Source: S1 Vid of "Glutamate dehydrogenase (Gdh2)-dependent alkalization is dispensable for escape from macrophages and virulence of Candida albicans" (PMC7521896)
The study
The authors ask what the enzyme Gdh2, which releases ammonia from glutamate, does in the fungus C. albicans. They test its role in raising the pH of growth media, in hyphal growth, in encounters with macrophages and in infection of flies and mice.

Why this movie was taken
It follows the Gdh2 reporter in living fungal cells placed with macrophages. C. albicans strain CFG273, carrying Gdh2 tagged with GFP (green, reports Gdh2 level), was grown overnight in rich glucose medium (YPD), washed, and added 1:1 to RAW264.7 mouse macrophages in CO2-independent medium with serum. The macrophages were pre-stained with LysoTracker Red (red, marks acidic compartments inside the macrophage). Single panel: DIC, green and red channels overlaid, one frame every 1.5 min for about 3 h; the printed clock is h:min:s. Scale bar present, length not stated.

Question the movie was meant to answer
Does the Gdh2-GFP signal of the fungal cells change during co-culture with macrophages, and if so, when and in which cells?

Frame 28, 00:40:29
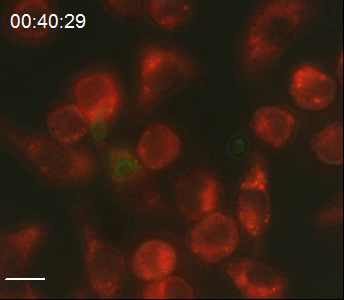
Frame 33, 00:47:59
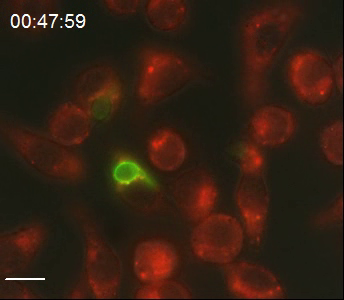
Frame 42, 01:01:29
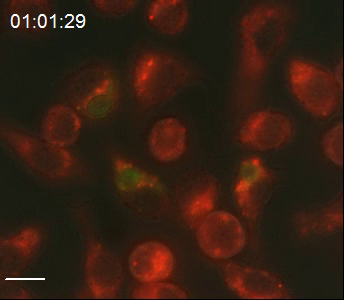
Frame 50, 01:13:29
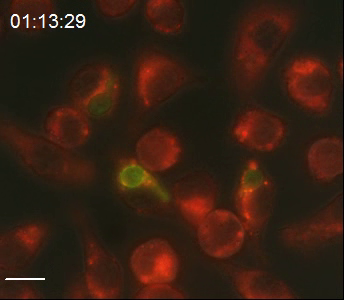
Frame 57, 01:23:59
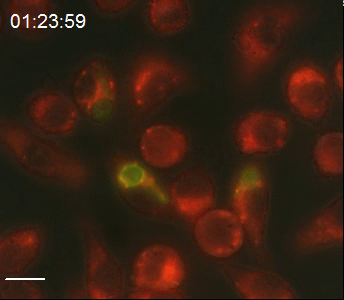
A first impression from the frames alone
Gdh2-GFP rises only after uptake, with a delay of tens of minutes, and not in every ingested yeast. Frames: all three yeasts are dim while free, and the still-free single yeast is dim at about 40-45 min. The first captured yeast has a filled, bright body around 01:13-01:37. The last captured one brightens from about 01:21 and is clearly bright at 02:00-02:24. Established: glucose-repressed amino-acid catabolic enzymes can be induced when glucose is scarce. Inference: the slow part of the rise fits induction in the phagosome, with capture time partly setting when each cell responds. There are only three cells, host haze overlaps the GFP, and no yeast stays outside to the end, so time in culture is not excluded.

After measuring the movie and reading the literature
Swallowed yeasts brighten, but one flash misleads
Two of three yeasts slowly become greener after a macrophage swallows them, as the authors already reported, but one of the three also flashes for a few minutes in a way that cannot be enzyme build-up, and the authors later stated that the tagged protein in this strain was Put2, not Gdh2.

The controls this claim needs were not filmed: untagged yeasts, dye-free hosts, and yeasts left outside to the end. Cause is therefore inferred.

The first reader saw yeasts brighten only after a macrophage ate them, with a delay, and not all of them. That is broadly right for 2 of 3 yeasts, but the rise is the paper's own result, a second signal is mixed in, and the tagged protein has the wrong name.

After subtracting host haze, yeast A climbs from 15 to 45 grey levels and C from 13 to 38, about threefold, peaking near 90 and 93 min. B never rises. Both risers hold above twice their free level only from 81-84 min, about 50 min after capture for A and 30 for C. C is still dim at 40-45 min, when A is rising, which favours uptake over time in the dish without settling it. The risers are brighter at the edge than the centre, not simply filled, so a surrounding shell may add to the rise.

A's strongest brightening, 1 of 3 yeasts, is different. Green around it triples between 43 and 48 min, then falls threefold in one frame. Red does not fall with it, nor do the other yeasts, and a simple defocus model keeps over 80k of the summed light where 30k was measured. Protein amount should not do this. In S2 one yeast of two in a macrophage does something similar from about 18 to 26 min while its sibling stays at 30-43, though it fades more slowly. Against a clean story, red and green steps correlate within each host (0.50-0.70), and all three yeasts drop together at frames 65-66. Smaller steps are thus probably focus or movement. The fluorophore and place of the flash are untested.

The source reports the rise and fall, shows these three yeasts in Fig 4B, and measures higher GFP in internal yeasts at 1 h in Fig 4C. Fig 4B's 27-min panel is the flash. Reviewers doubted the movies; the authors cited focal shifts.

A 2021 correction states that the strain was Put2-GFP and re-labels this movie. Remade Gdh2-GFP cells also brighten but stay stable. Similar reporters rise only in eaten yeasts elsewhere.

So the finding is known in its main part. What is left is per-yeast timing and a caution: peak green here should not be read as enzyme level.

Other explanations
Focal-plane shift or yeast movement: the authors' reason for not quantifying, and they ascribe rapid pHrodo changes in S12 to phagosomes leaving focus. For: red-green step correlations 0.50-0.70, the shared fall of all three yeasts at frames 65-66, C's late steps following its red, odd frame 41. Against, for A's main spike only: red and neighbours do not fall, field sharpness 4.74 to 4.66, modelled defocus keeps the integral. About 0.15 for A's main spike; about 0.6 for the smaller steps.
Time in culture or medium instead of uptake: for, no yeast stays outside to the end; against, C is dim at 40-45 min and the paper's 1-h ext/int comparison. About 0.2 as main cause of the slow rise.
LysoTracker bleed-through or red-to-green conversion: for, green haze around eaten yeasts and greener S2 hosts over time; against, uninfected RAW cells keep a green/red ratio of 0.09-0.14 while A's surroundings reach 1.01. Untested; about 0.3 as flash source.
Host autofluorescence: untested; about 0.2 for the haze.
GFP brightness change from fungal pH: an evenly spread GFP should look filled, but cortical mitochondria (Put2-GFP) could give an edge, and the slow signal is edge-weighted too. About 0.15 for the flash.

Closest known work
Nearest: PMC8405231 (opened), the correction: same movie re-attributed to Put2-GFP, same rise, peak near 1 h and fall. Left as new: per-yeast timing, 1 of 3 not rising, and the flash.
PMC7521896 (opened): same movie and rise, original Gdh2 label. PMC8525757 (opened): replaces one supplementary figure only.
PMC6386415 (opened, passages): Put2-HA in yeasts inside RAW264.7 at 90 min; fixed cells, no kinetics.
PMC10621835 (opened, passages): CFG219 Put2-GFP in skin; states robust Put3-dependent expression in phagocytosed cells; no flash in the passages read.
PMC3528649 (opened, passages): ICL1 and MLS1 GFP reporters rise only in yeasts eaten by neutrophils; other genes and host cell.
PMC6134096 and PMC11543600 (not opened): leads on phagosome damage and on dye photoconversion.

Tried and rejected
Lamp or display change for A's main spike: rejected, red and neighbours do not follow at frames 34-35. Repeated or spliced frames: none. Gaussian defocus for A's main fall: rejected within the model only. Bulk dye conversion in uninfected S1 hosts: not seen.
Failed or unusable: automatic flash search fires on most S2 frames, so S2 events cannot be counted by it; in S1 it returned frames 32, 33, 34 and 40, near A. Core/rim ratio is noisy, but if anything falls in C after uptake, from about 2.4-3.7 to 1.4-1.7, against a purely filled signal. DIC near A is spoiled by compression, so germ tube or host tubule is unresolved for A's tail. Tracks before frame 22 jump in places, so free levels are medians. Capture times are by eye. S2's fall is slower than S1's (536, 375, 323, 297 over frames 13-16), and red there declines afterwards, 103 to 75 by frame 16.

